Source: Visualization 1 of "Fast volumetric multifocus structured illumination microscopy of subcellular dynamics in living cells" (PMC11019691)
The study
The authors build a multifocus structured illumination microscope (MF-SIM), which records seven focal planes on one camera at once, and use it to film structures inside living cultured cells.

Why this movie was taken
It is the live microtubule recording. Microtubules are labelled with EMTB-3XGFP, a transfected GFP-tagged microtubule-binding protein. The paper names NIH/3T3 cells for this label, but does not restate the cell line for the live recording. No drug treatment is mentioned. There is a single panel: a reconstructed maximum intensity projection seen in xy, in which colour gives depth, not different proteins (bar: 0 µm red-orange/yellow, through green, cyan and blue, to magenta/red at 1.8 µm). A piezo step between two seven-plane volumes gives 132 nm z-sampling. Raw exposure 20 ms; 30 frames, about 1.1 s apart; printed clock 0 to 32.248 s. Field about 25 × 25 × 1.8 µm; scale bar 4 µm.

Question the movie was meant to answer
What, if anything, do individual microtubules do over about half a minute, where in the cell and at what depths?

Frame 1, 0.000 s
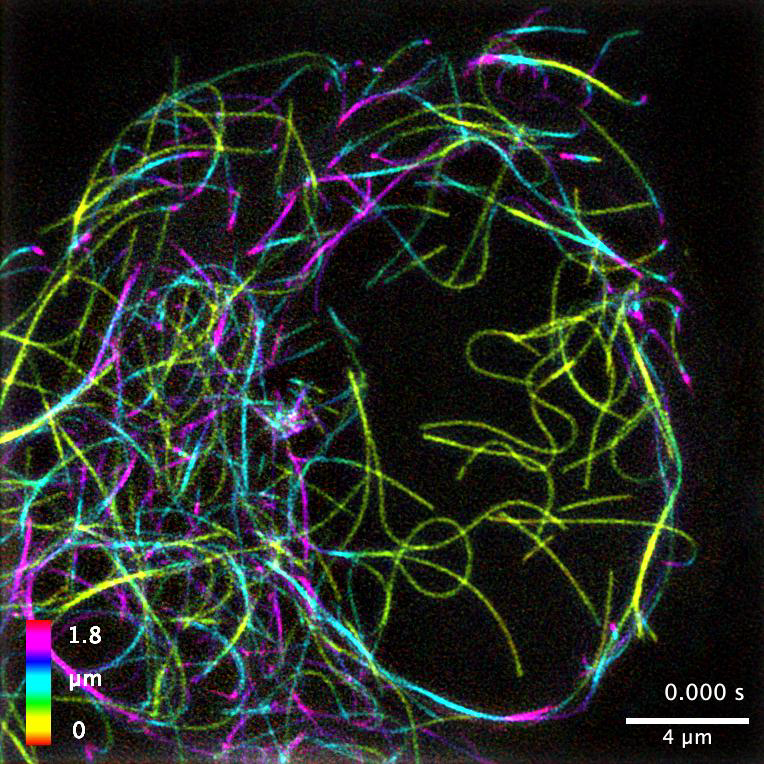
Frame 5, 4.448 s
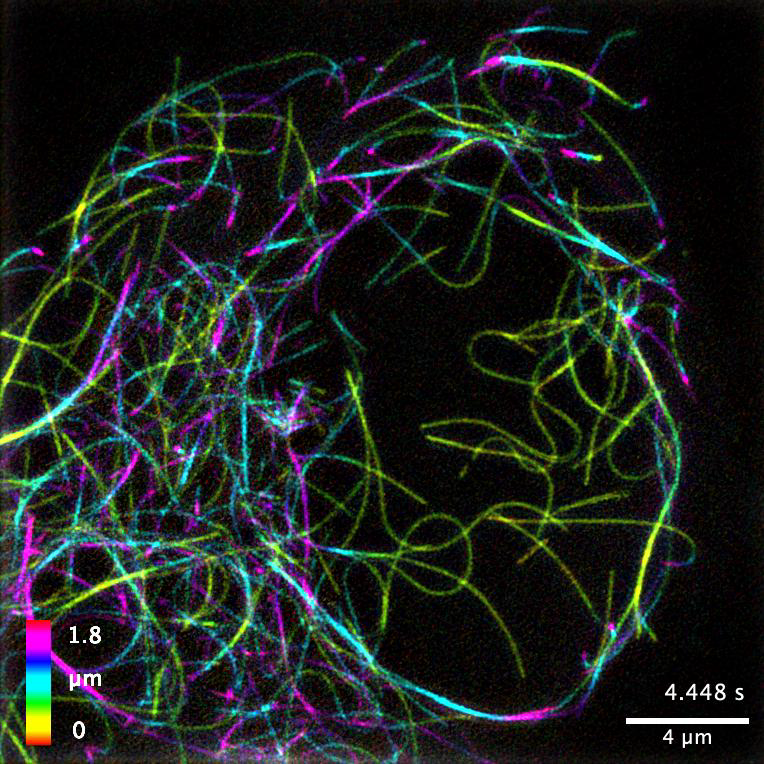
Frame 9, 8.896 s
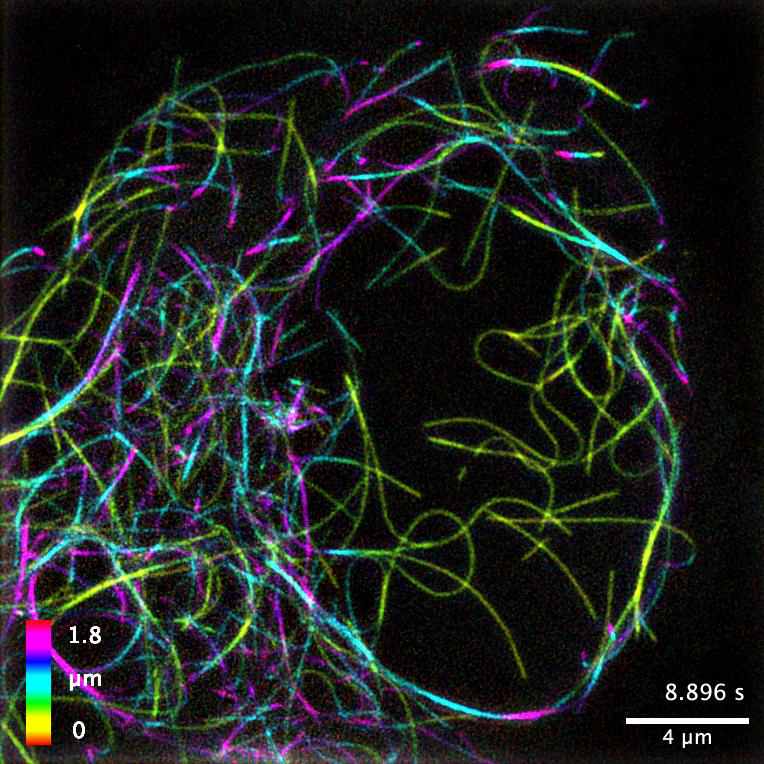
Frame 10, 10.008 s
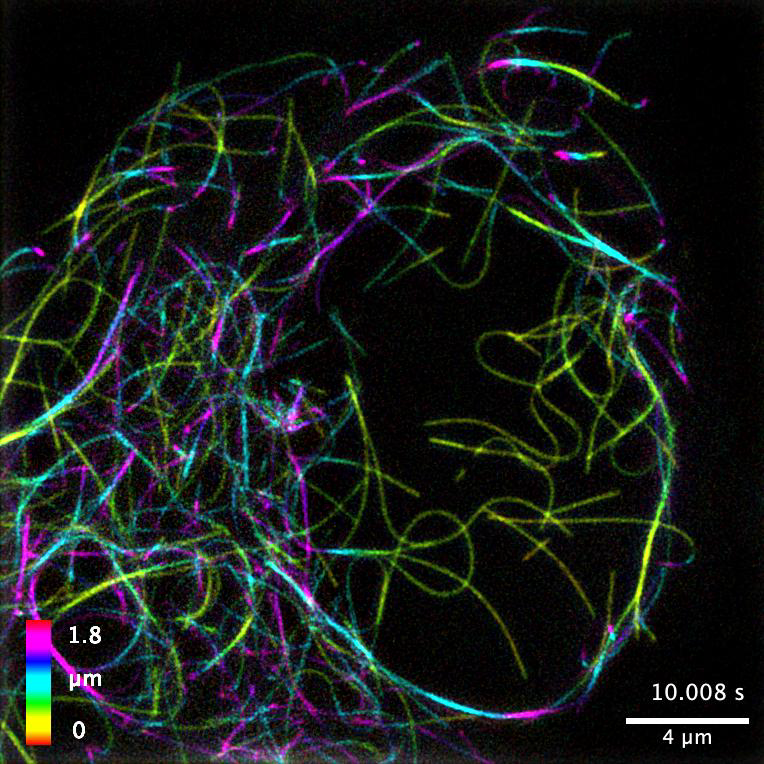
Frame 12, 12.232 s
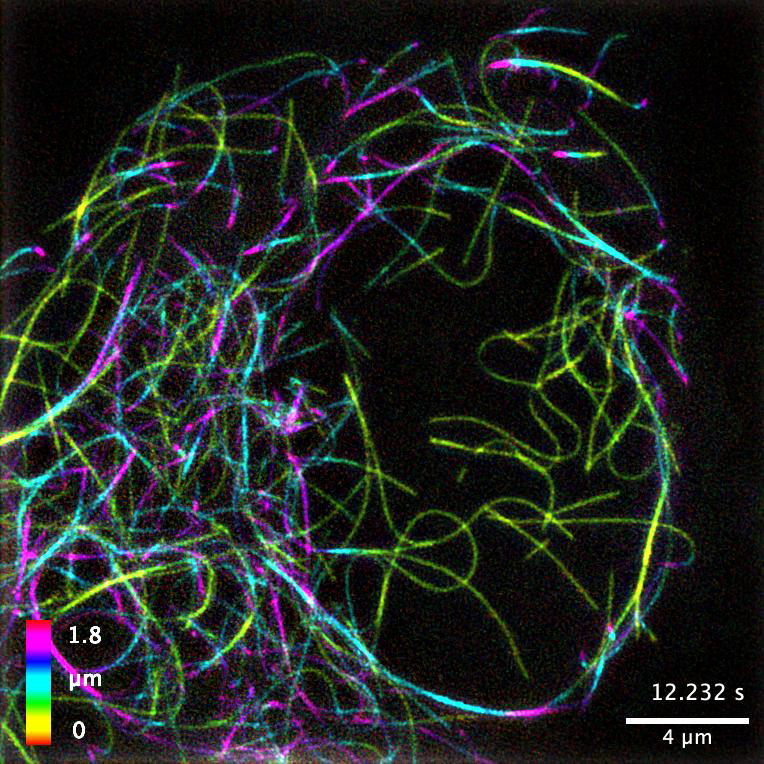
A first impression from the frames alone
A constant-length microtubule slides out, pauses, then reverses and slides back along its axis. Seen: the filament withdraws about 0.8 µm by frame 8, pauses, then advances from about frame 14 at up to about 0.2 µm/s. Both ends move together while both are visible, which argues against end growth or shrinkage. Established: motors can transport microtubules lengthwise. Inference: reversal along one path suggests competing motors, switching motor engagement or elastic recoil.

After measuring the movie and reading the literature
A microtubule slides lengthwise, pauses, then slides back
In one cell, one roughly 6-micrometre microtubule over the dark, presumably nuclear, area slid lengthwise by just under a micrometre, stopped for about seven seconds, then slid back, with both its ends shifting the same way while both could be seen; what drove it was not tested.

What could not be tested comes first. No motor was inhibited, polarity is unknown, and lattice marks, the decisive test of sliding against end dynamics, came out inconclusive. The evidence is one filament in one cell (n = 1 of 1 measured).

Microtubules change length at their ends, but whole filaments can also be moved along their axis. To tell these apart one needs both ends of the same filament. This movie offers that for one microtubule of about 6 µm, running from inside a hairpin-shaped neighbour, across the dark, presumably nuclear, area and through a bundle at its upper edge.

The first reader's description holds up. Between frames 3 and 8 the lower tip withdrew 0.8-0.9 µm while an upper tip emerged beyond the bundle. Both stood still for about 7 s. From frame 14 the lower tip advanced at up to 0.34 µm/s while the upper tip sank back into the bundle by frame 17. With both ends visible (frames 4-16) the length was 5.86 ± 0.11 µm and end positions correlated at 0.85, though with slope 0.68 and a 0.26 µm mismatch in frame 15. Neighbours barely moved.

Three corrections. The return is faster than stated and longer than the withdrawal: 1.7 µm, carrying the tip across the hairpin, though only its first 0.6 µm is matched at the other end. Constant length is measured only in frames 4-16. After frame 22 the tip slowly withdraws about 0.46 µm, seen at one end only.

Bodily sliding of one free filament is the best reading, about 85%. Matched growth and shrinkage that swap ends would be extraordinary, but speckle favours a co-moving lattice only during withdrawal, not the advance or pooled short lags. Competing motors remain an inference. Overshoot after a pause argues against simple recoil; the slowing return argues for it. The hairpin's apex starts moving the same way one or two frames earlier, then stops, so a shared local push may have begun the return.

The source paper says only that microtubules reorganise regularly; figure 3A shows this cell as a still, and the series in 3B covers another region. The nearest opened paper documents lengthwise translation beneath the nucleus, pins lasting 20-40 s and relaxation, sometimes backwards, linked to dynein (PMC4790857). Sliding is also reported in U2OS cells (PMC9998657), beta cells (PMC12582565) and, in both directions, fly neurons (PMC4739764). What is left as new is one clear example with both ends in view through a reversal: a new case of a known behaviour. Fiducial-marked lattices and acute motor inhibition would be the next tests.

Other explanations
1. Treadmilling or coordinated end dynamics (about 7%): needs growth at one end matched to shrinkage at the other and a swap of roles; free minus ends are stated never to polymerise in cells (PMC4790857). The speckle test did not exclude it. Retraction f4-9 favours a co-moving lattice (r 0.40 versus 0.21 static; but a half-scale shift gives 0.42); f4-17 gives 0.25 versus 0.20; advance f14-20 no signal (0.10 on 8 pairs versus -0.04); f22-30 0.21 versus 0.18. Pooled pairs are equal at lag up to 2 (0.265 co-moving, 0.271 static) and weakly favour co-moving at lag up to 8 (0.326, 0.261); static-pair control 0.46.
2. Two filaments overlapping in the bundle (about 6%): the continuous axis, shared depth colour and simultaneous changes argue against; the path inside the bundle is not resolved.
3. Stage, cell or nuclear drift (<1%): against it, near-static neighbours.
4. Axial motion or colour-projection artefact (about 2%): the ends stay yellow-green within the volume, and the opposite end changes oppositely.
5. Dragging by the hairpin microtubule or a shared local push (a cause of sliding, not an alternative to it): its apex moves the same way by 14 px over f12-16 (63 to 49), starting 1-2 frames before the rod, then stops while the rod advances another 33 px. A shared push at onset is possible; dragging throughout is not.

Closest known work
Nearest: PMC4790857 (opened): bleach-marked microtubules under the nucleus of LLC-PK1 cells translate along their length, mostly plus-end directed and dynein dependent, against pins lasting 20-40 s, then relax, sometimes back the opposite way. Same: place, lengthwise motion, time scale, return. Differs: segments of longer filaments forming bends. What is left as new: one example with both ends of a short free filament visible through a reversal.
PMC9998657 (opened): stable microtubules slide at about 0.7 µm/s in U2OS cells; reversal not described in the passages read.
PMC12582565 (opened): KIF5B-driven sliding in MIN6 beta cells with fiducial marks; reversal not described in the passages read.
PMC4739764 (opened): microtubules slide in both directions in Drosophila neurons, and it cites bidirectional transport of short axonal fragments; a population in axons.
PMC2481337 and PMC2695801 (ids tried from memory) were not available and are not used as evidence.

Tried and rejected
Drift, splicing and whole-frame brightness as causes. Speckle registration to prove lattice motion: inconclusive. Automated error-function fits of ends in the bundle or under the hairpin gave meaningless values and were dropped. Apparent lengthening after f17 attributed to the bundle edge. ER movie as control: not informative. A last literature search was refused because the allowance was spent, so absence of an exact match in print is not well tested.

